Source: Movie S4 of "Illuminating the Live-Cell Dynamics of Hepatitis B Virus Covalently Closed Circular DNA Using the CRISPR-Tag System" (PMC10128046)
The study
The authors put a CRISPR-Tag into recombinant covalently closed circular DNA (rcccDNA) of hepatitis B virus (HBV) and duck hepatitis B virus (DHBV), and follow these episomes in living DI-3 cells, a HepG2-derived human line.

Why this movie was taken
To track how single fluorescent foci move. DI-3 cells express dCas9-14xGFP11 and GFP1-10-NLS; the two parts form green GFP, which an sgRNA directs to the tag, so tagged rcccDNA appears as green foci. Unbound GFP may give diffuse green. Six panels show different examples: HBV in the top row, DHBV in the bottom row. Computed trajectories are drawn over the foci; the small colour bar in each panel probably codes time along the track, but this is not stated. Images were taken every 0.2 s for 500 frames (about 100 s); the file repeats many frames, so its frame number is not a direct clock. Scale bar 5 µm. Text labels appear in some frames.

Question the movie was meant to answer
How do tagged HBV and DHBV episomes move over this time, and do the examples differ?

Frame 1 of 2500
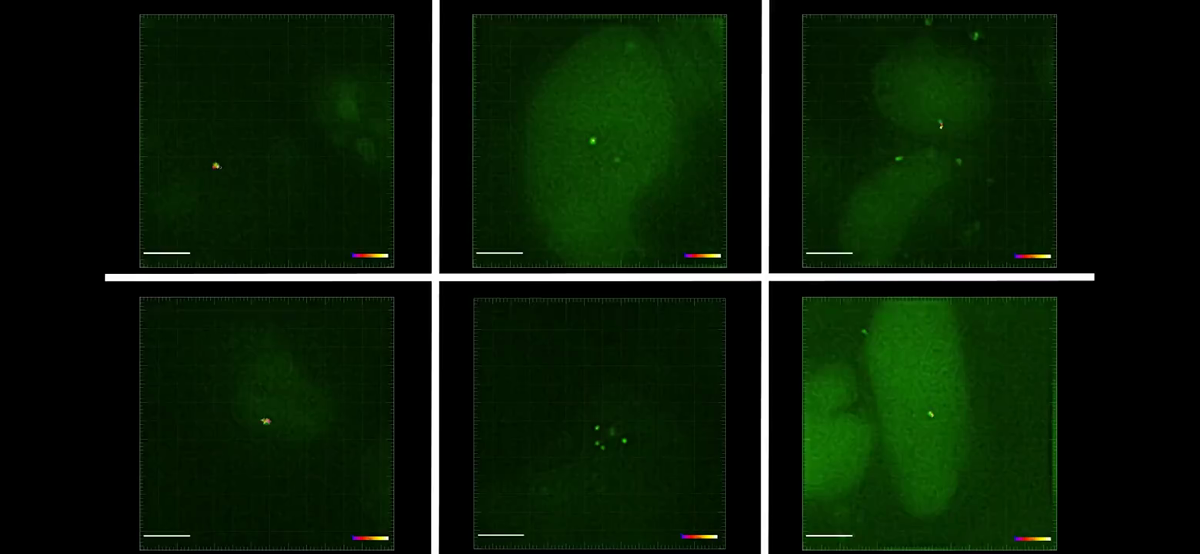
HBV and DHBV keep their genomes in the nucleus as cccDNA, a small circular episome that, from other work, is packaged with histones and transcribed by host polymerase II to make viral RNAs. Having no centromere, it presumably moves by thermal jostling within chromatin, limited by crowding or by tethering to host chromosomes. Here the recombinant circles carry a CRISPR-Tag. The sgRNA brings dCas9-14xGFP11 to its repeats and GFP1-10 completes each fluorophore, so many GFPs gather on one episome, or on several close together. The experiment asks how freely these foci wander over about 100 s.

At the start, the DI-3 nuclei hold very different amounts of diffuse GFP, probably unbound reporter concentrated there by the NLS. The central HBV nucleus and the right-hand DHBV nucleus are strongly filled, each with a compact focus well inside, and the HBV one also has a fainter second spot, perhaps carrying less dCas9 or lying out of focus. The middle DHBV example has about five separate foci within a few micrometres. Some spots in the right-hand panels lie outside the evident nuclei, so they could be cytoplasmic DNA or reporter aggregates rather than nuclear episomes. Movement cannot yet be judged; the short track marks already drawn are computed overlays.

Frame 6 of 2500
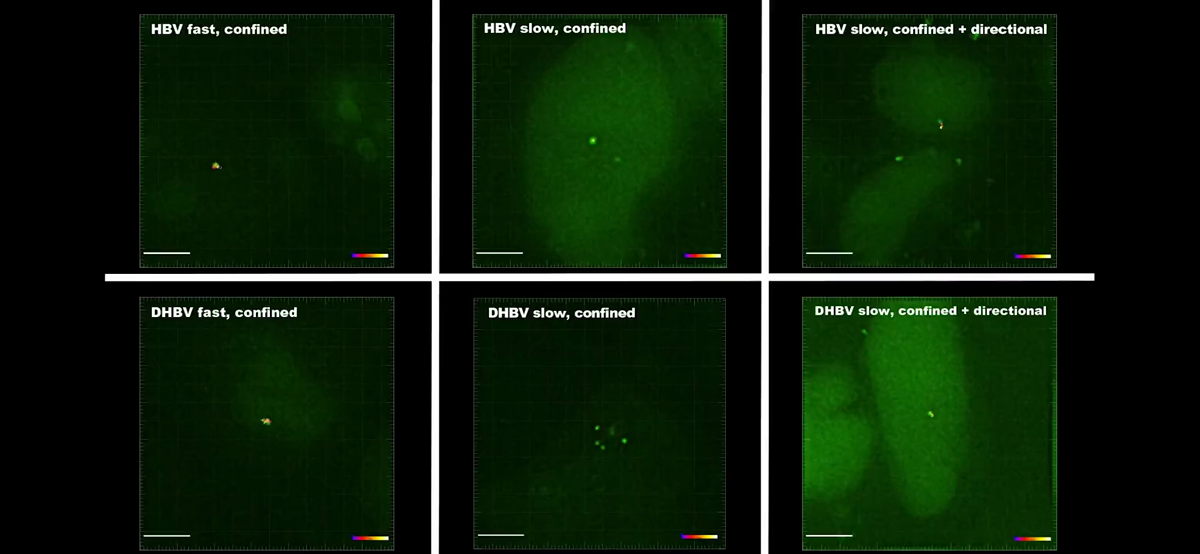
The tagged episomes have not visibly moved: both foci in the central HBV nucleus and the cluster in the middle DHBV example keep their places. Since the file repeats frames, little or no real time may have passed.

The new labels give the authors' classes, the same three for each virus: fast confined, slow confined, and slow confined plus directional. Confined means an episome explores only a small territory, as expected if chromatin crowds it or a tether holds it to a host chromosome. Fast and slow would then probably reflect how loose that cage or tether is. A directional component means net drift on top of the jostling, which could come from active transport, but also from chromatin flow or the whole nucleus shifting. Other spots in the same field offer a check, since shared drift would point to the cell rather than the episome. The labels are the authors' verdicts; these frames do not yet test them.

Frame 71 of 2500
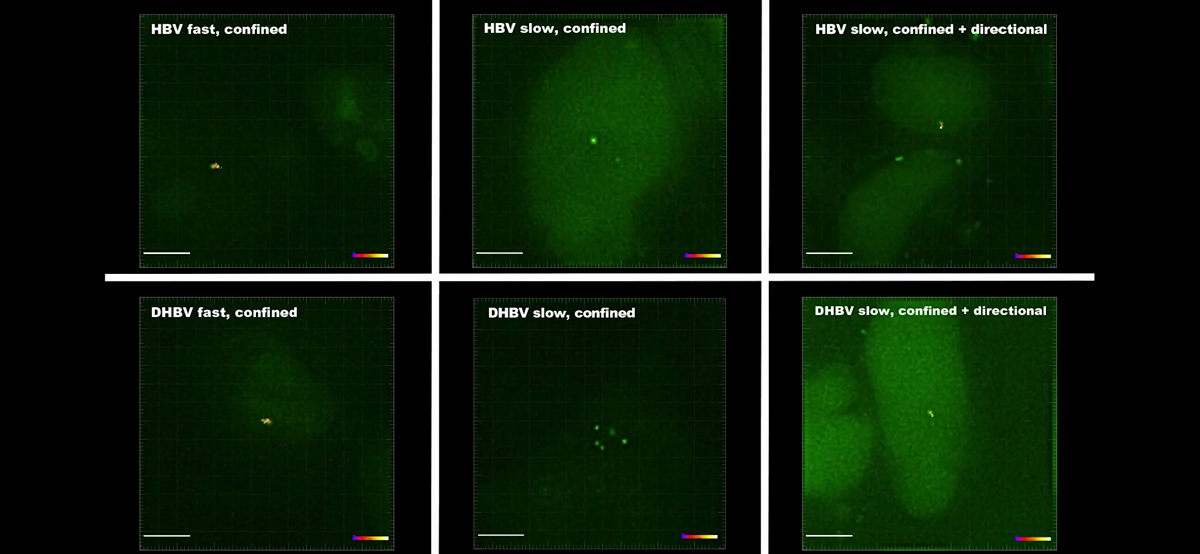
The slow episomes stay in place, as expected if chromatin crowding or a tether holds them. If the marker creeping along each colour bar tracks acquisition, about 5-6 s have passed, and the DHBV cluster makes the clearest case: each focus has shifted by no more than about 0.05 µm, with no swapping, merging or dispersal. Each is probably held locally, or all sit in one chromatin region. The main HBV focus moves by no more than about 0.1 µm. A freely diffusing small circle would be expected to wander further.

The "fast" episomes already behave differently. The HBV one has moved about 0.3 µm to one side of its overlaid track and the DHBV one about 0.2 µm, so their cage or tether seems looser, though neither is crossing its cell. The tracks seem to be fixed drawings of each whole path, so motion has to be read from the focus itself.

The HBV "directional" focus has shifted only about 0.1 µm, toward the near edge of its nucleus, which is too little to call drift. The bright spots outside these nuclei persist.

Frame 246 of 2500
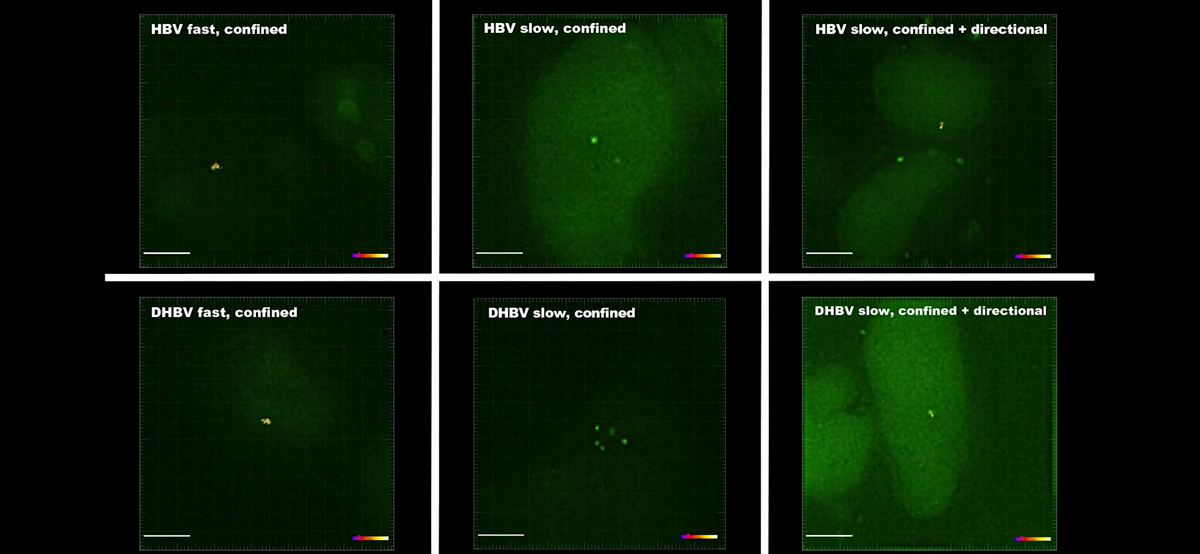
The slow episomes remain held near their starting sites, which strengthens the case for confinement. About 20 s have now passed by the colour-bar marker, between three and four times as long as at the last note. Free diffusion would nearly double the typical displacement over that extension, yet every DHBV cluster member is still within about 0.05 µm of its start, and the two foci in the central HBV nucleus keep their separation of about 3.3 µm. That is as tight as chromosomal loci, whose tracks in another human line spread over a radius of about 0.09-0.15 µm in 80 s (PMC10022681), or tighter. An episome held to a host chromosome would behave this way; HBV DNA does contact active host chromatin in other work (PMC7769987).

The "fast" episomes roam more: the HBV focus now sits about 0.4 µm from its first position, while the DHBV focus moves back and forth at one end of its track. Fast therefore probably describes jitter inside a larger cage.

The HBV "directional" focus is now about 0.2 µm nearer the nuclear edge than at the start. The DHBV one has shifted by no more than about 0.1-0.2 µm in a steady nucleus. Neither yet rules out jitter.

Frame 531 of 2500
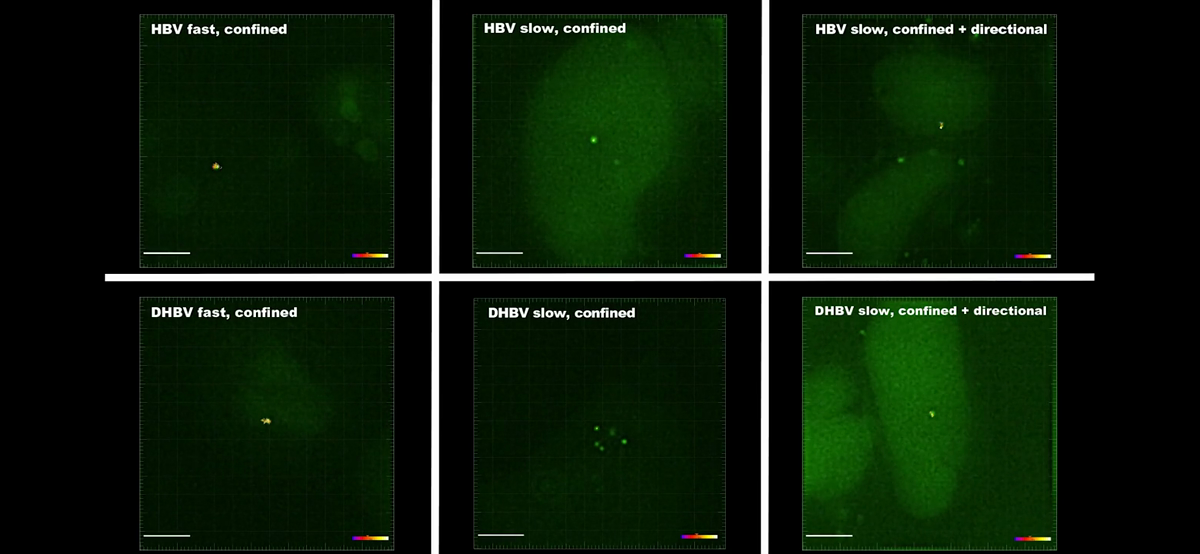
The slow episomes are still confined about 42 s in, roughly twice the time covered at the last note. Free diffusion would increase typical displacement about 1.5-fold from then, yet every member of the DHBV cluster is within about 0.1 µm of its start and the main focus in the central HBV nucleus stays put. Local tethering or chromatin crowding remains the likeliest explanation, though these frames cannot separate the two.

The "fast" DHBV focus swings to one end of its patch, about 0.3 µm, and begins to return, and the HBV one works back over its track. Such reversals are what jitter in a cage should produce.

The DHBV "directional" focus leaves its side of the track and moves about 0.2 µm along it, while the nuclear outline stays within about 0.05 µm. That is the first movement in this example that the nucleus does not share. The HBV "directional" focus adds only about 0.1 µm.

The weaker HBV spot and one of the two bright spots beside the lower "directional" HBV nucleus dim, faster than the diffuse GFP around them; a focus change on top of bleaching would explain this without loss of DNA.

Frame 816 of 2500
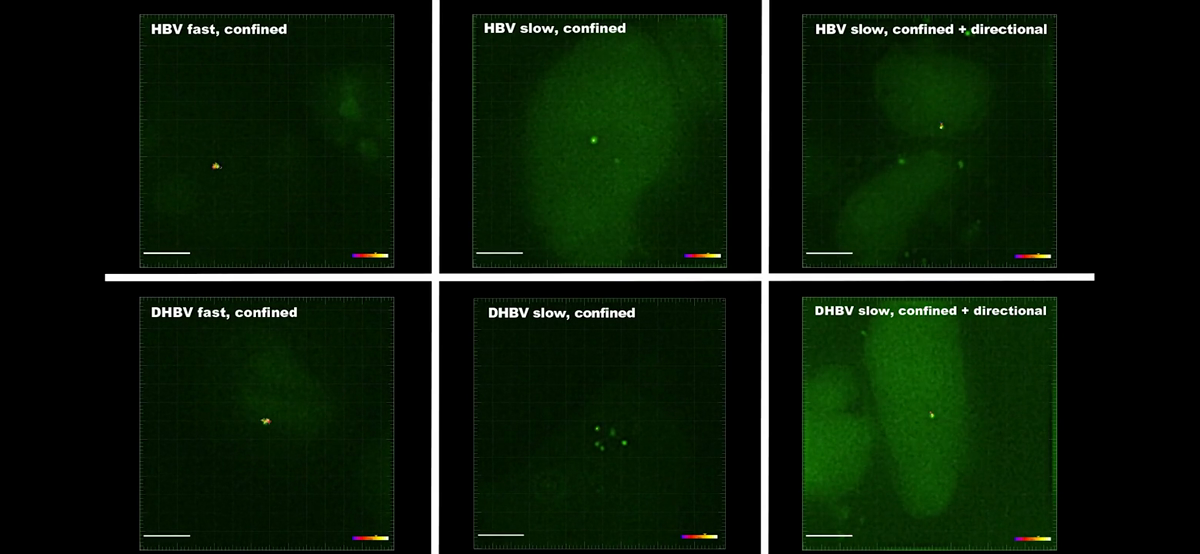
The "directional" episomes now make their clearest moves, about 65 s into the recording. Between roughly 41 and 57 s the HBV focus shifts about 0.3 µm toward the near edge of its nucleus, some 0.02 µm per second. The nuclear edge beside it moves only about 0.1 µm in that time, so most of the step is the episome's own or that of the chromatin carrying it. Over the same period the DHBV focus travels about 0.4 µm further along its track while its nucleus holds still. These are slow, persistent shifts rather than back-and-forth jitter. They could reflect active transport, but also local chromatin flow or slow relaxation of a tether, and one run per nucleus could still be chance.

The "fast" episomes move as far but turn back. The HBV focus jumps about 0.5 µm to one side and returns within some 15 s, and the DHBV focus crosses much of its patch. This fits quick jitter in a larger cage or on a flexible tether.

The DHBV cluster keeps its spacing and both foci in the central HBV nucleus hold their separation, so slow confined episomes show neither behaviour.

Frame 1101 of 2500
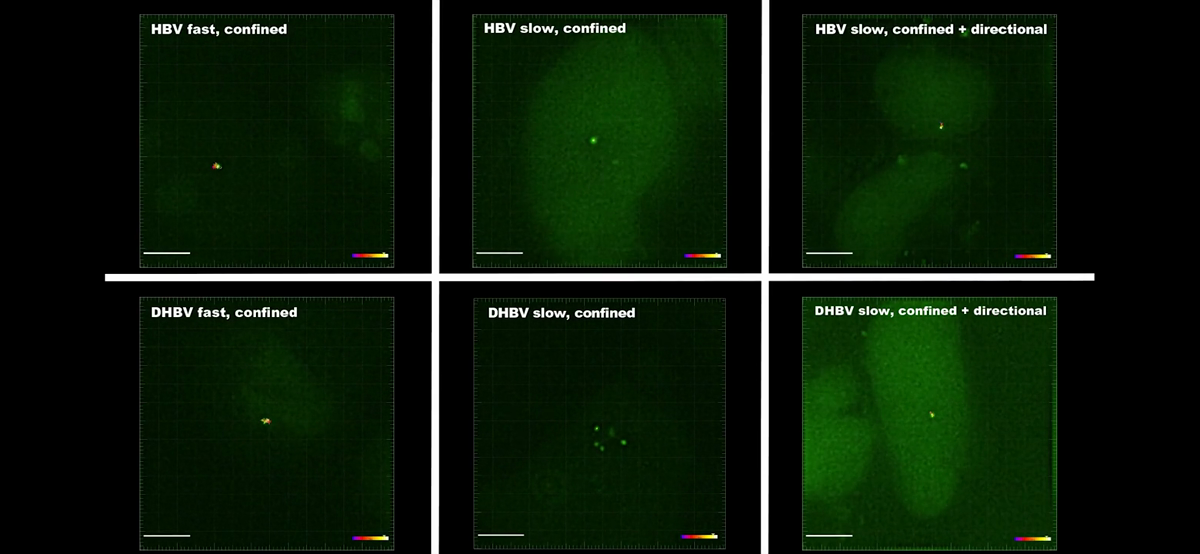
The "directional" episomes stop advancing at about 65-88 s. The HBV focus settles near the nuclear edge, about 0.6-0.7 µm from where it began, and now shifts no more than its nucleus does. The DHBV focus reaches its furthest point, about 0.55 µm from its earlier end, and then comes back by almost 0.2 µm. A return is hard to square with steady transport and fits a shift between nearby sites, or a tether that yields and recoils.

The slow episomes stay caged. Between 6 s and now free diffusion should have widened typical displacement about fourfold, yet the main HBV focus remains within about 0.1 µm and the DHBV cluster members within about 0.2 µm, with their spacing unchanged. Such a plateau argues for a cage or tether over very slow diffusion.

The "fast" DHBV focus visits the opposite end of its patch from the one it reached earlier, a span of about 0.9 µm. The "fast" HBV focus edges toward the far end of its track; structures in the neighbouring cell have shifted about 0.4 µm the same way, so cell or stage drift may contribute.

The weaker HBV spot fades and has crept about 0.3 µm while its bright neighbour stayed put, so two episomes in one nucleus can be held differently.

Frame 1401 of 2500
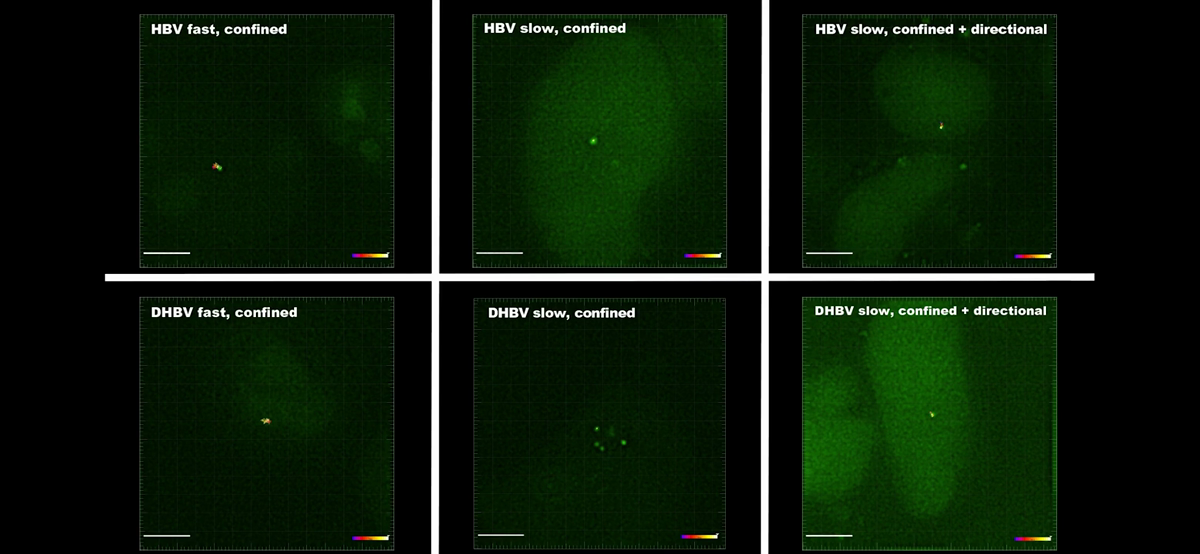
The "fast" HBV episome makes the main move as the recording reaches about 100 s, where the colour-bar marker stops. It leaves the patch it has been working over and sits beyond its far end, about 0.2 µm from its last position and some 0.8 µm from its early position on the other side. Structures in the neighbouring cell have drifted about 0.4 µm in the same direction over the recording, so perhaps half of that long shift is shared movement and the rest an excursion of the episome. Time-averaged light puts this focus inside a large faint oval with rounder, brighter bodies, probably a nucleus with nucleoli.

The DHBV cluster keeps its arrangement, and the main focus in the central HBV nucleus holds its site. The HBV "directional" focus stays at its new place near the nuclear edge. The DHBV one slips a further 0.1 µm back toward where it began, so its run has been largely undone.

The foci persist, so dCas9 presumably stays on the tag, or is replaced, well enough to keep each episome marked. A load of dCas9-14xGFP11 could slow an episome, but drag alone would not impose a boundary, so it cannot by itself explain confinement.

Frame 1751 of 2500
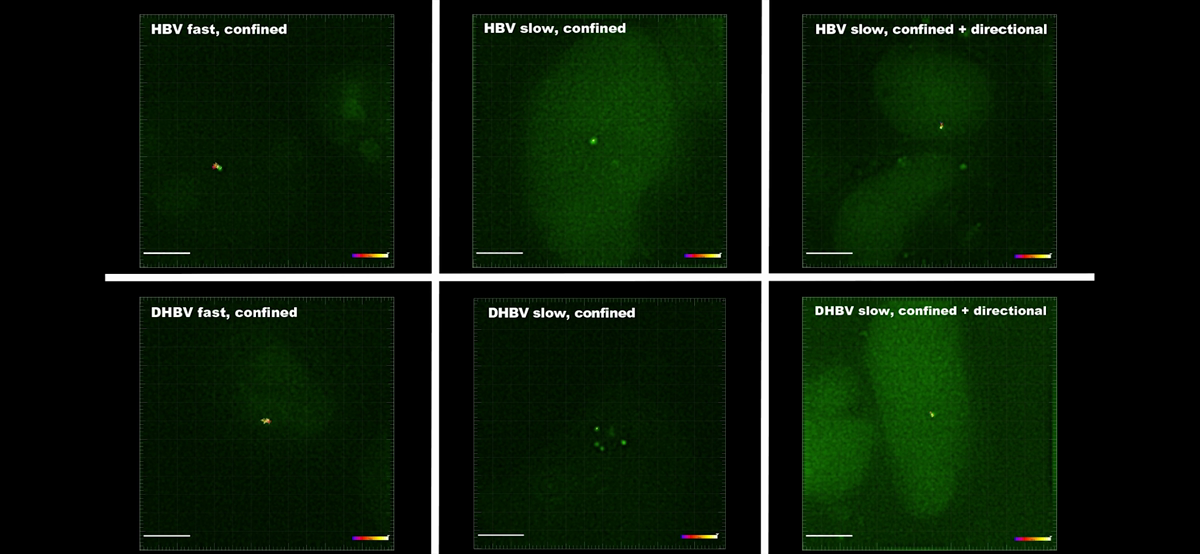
None of the tagged episomes changes place, and the reason is the recording rather than the biology. The colour-bar marker already stood at its end and does not advance, and even the "fast" episomes, which could move several tenths of a micrometre within seconds, are frozen. The fine grain of diffuse GFP also stays the same, whereas fresh exposures of unbound reporter would differ.

The file is therefore holding its last exposure, and this interval adds nothing for or against confinement, tethering or directional motion. The evidence rests on the 100 s already shown: slow episomes that stay within about 0.2 µm, fast ones that roam a patch approaching a micrometre, and two "directional" ones that shift by about half a micrometre before stopping or turning back.

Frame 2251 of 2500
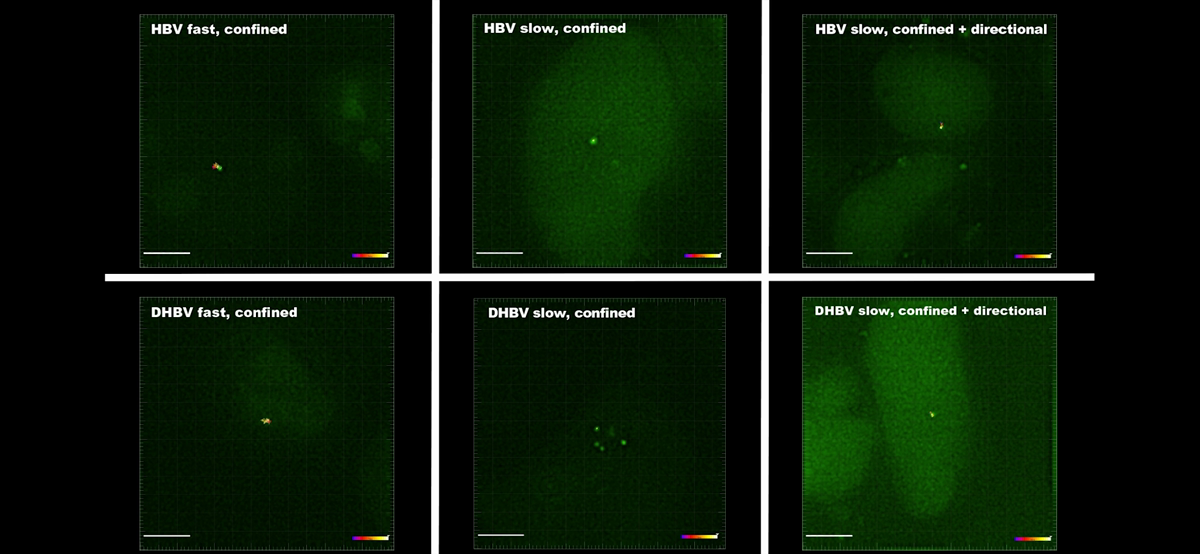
The tagged episomes and the grain of diffuse GFP are again unchanged, so the last exposure is still being held and this stillness says nothing about how tightly the episomes are kept.

Taken over the 100 s that were recorded, the example type separates the episomes better than the virus does. The main focus in the central HBV nucleus and the DHBV cluster barely move, and the cluster's spacing changes by no more than about 0.1 µm, as expected if local chromatin holds each episome. The "fast" HBV and DHBV foci each roam about 0.9 µm, repeatedly turning back, so they are probably on a longer tether or in a looser cage; part of the HBV range may be drift of its cell.

The "directional" foci each made one visible shift. The HBV one moved about 0.6-0.7 µm toward the edge of its nucleus and stayed, with up to about half of that shared by the nucleus. The DHBV one moved about 0.55 µm in a steady nucleus and then came more than halfway back. A single step of that kind is real movement, but it does not show that a motor drives it.

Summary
HBV and DHBV cccDNA are nuclear circles without centromeres, so their motion presumably reflects thermal jostling limited by surrounding chromatin or by tethers to it. HBV DNA contacts active host chromatin in other work (PMC7769987). Here dCas9-14xGFP11 recruits GFP1-10 to the CRISPR-Tag, marking one episome or several close together.

The recording runs to about frame 1250, where the colour-bar marker reaches its end. With each exposure shown about 2.5 times, frame 71 is about 6 s, frame 531 about 42 s, frame 816 about 65 s and frame 1250 about 100 s. Later frames hold the last exposure. The drawn tracks stay fixed while the foci move over them.

The slow HBV focus and the DHBV cluster moved no more than about 0.2 µm. The "fast" foci roamed about 0.9 µm, often turning back. The HBV "directional" focus moved about 0.6-0.7 µm toward its nuclear edge and stayed. The DHBV one moved about 0.55 µm, then came more than halfway back. Several weaker spots dimmed, probably through bleaching or focus change.

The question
The movie answers partly. The examples differ by class more than by virus. Slow confined episomes are as still as chromosomal loci, which spread over a radius of about 0.09-0.15 µm in 80 s in another human line (PMC10022681), or stiller. Between 2 and 80 s free diffusion would widen displacement about sixfold; the main HBV focus and the "fast" DHBV focus widen only about twofold, so both are confined. The "fast" HBV focus widens just over threefold, partly with shared drift, so its boundary is less clear.

Directional shifts are visible. The HBV focus makes its main step, about 0.3 µm, between 41 and 57 s, while the nuclear edge moves about 0.1 µm. The DHBV focus travels while its nucleus holds still. One run each, one of them largely reversed, cannot show active transport. Six selected examples cannot show how common each class is.

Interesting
1. Two bright spots beside the lower nucleus in the "directional" HBV example shift together by about 0.6-0.7 µm, broadly the way the tracked focus goes, and one dims to about a third. The lower nucleus retreats about 0.4-0.5 µm, and the edge of the upper nucleus beside the focus moves up to about 0.4 µm by the end. Cell movement may therefore supply part of the "directional" track. I am confident of the shifts and unsure of the share. A nuclear-envelope marker and tracking relative to a labelled chromosomal locus would help.

2. Structures in the cell neighbouring the "fast" HBV example drift about 0.4 µm in the direction of that focus's late excursion, which could account for about half of its long shift. My confidence is moderate, because its own nucleus is too faint to follow.

3. The DHBV foci form a stable cluster: their spacing changes by no more than about 0.1 µm while all drift slightly together. They could share one chromatin region or compartment, or be held separately in the same slowly moving nucleus. In the central HBV nucleus, by contrast, the weaker spot creeps about 0.35 µm while the main one stays. DNA FISH, chromatin markers and mobility after blocking transcription could distinguish these.

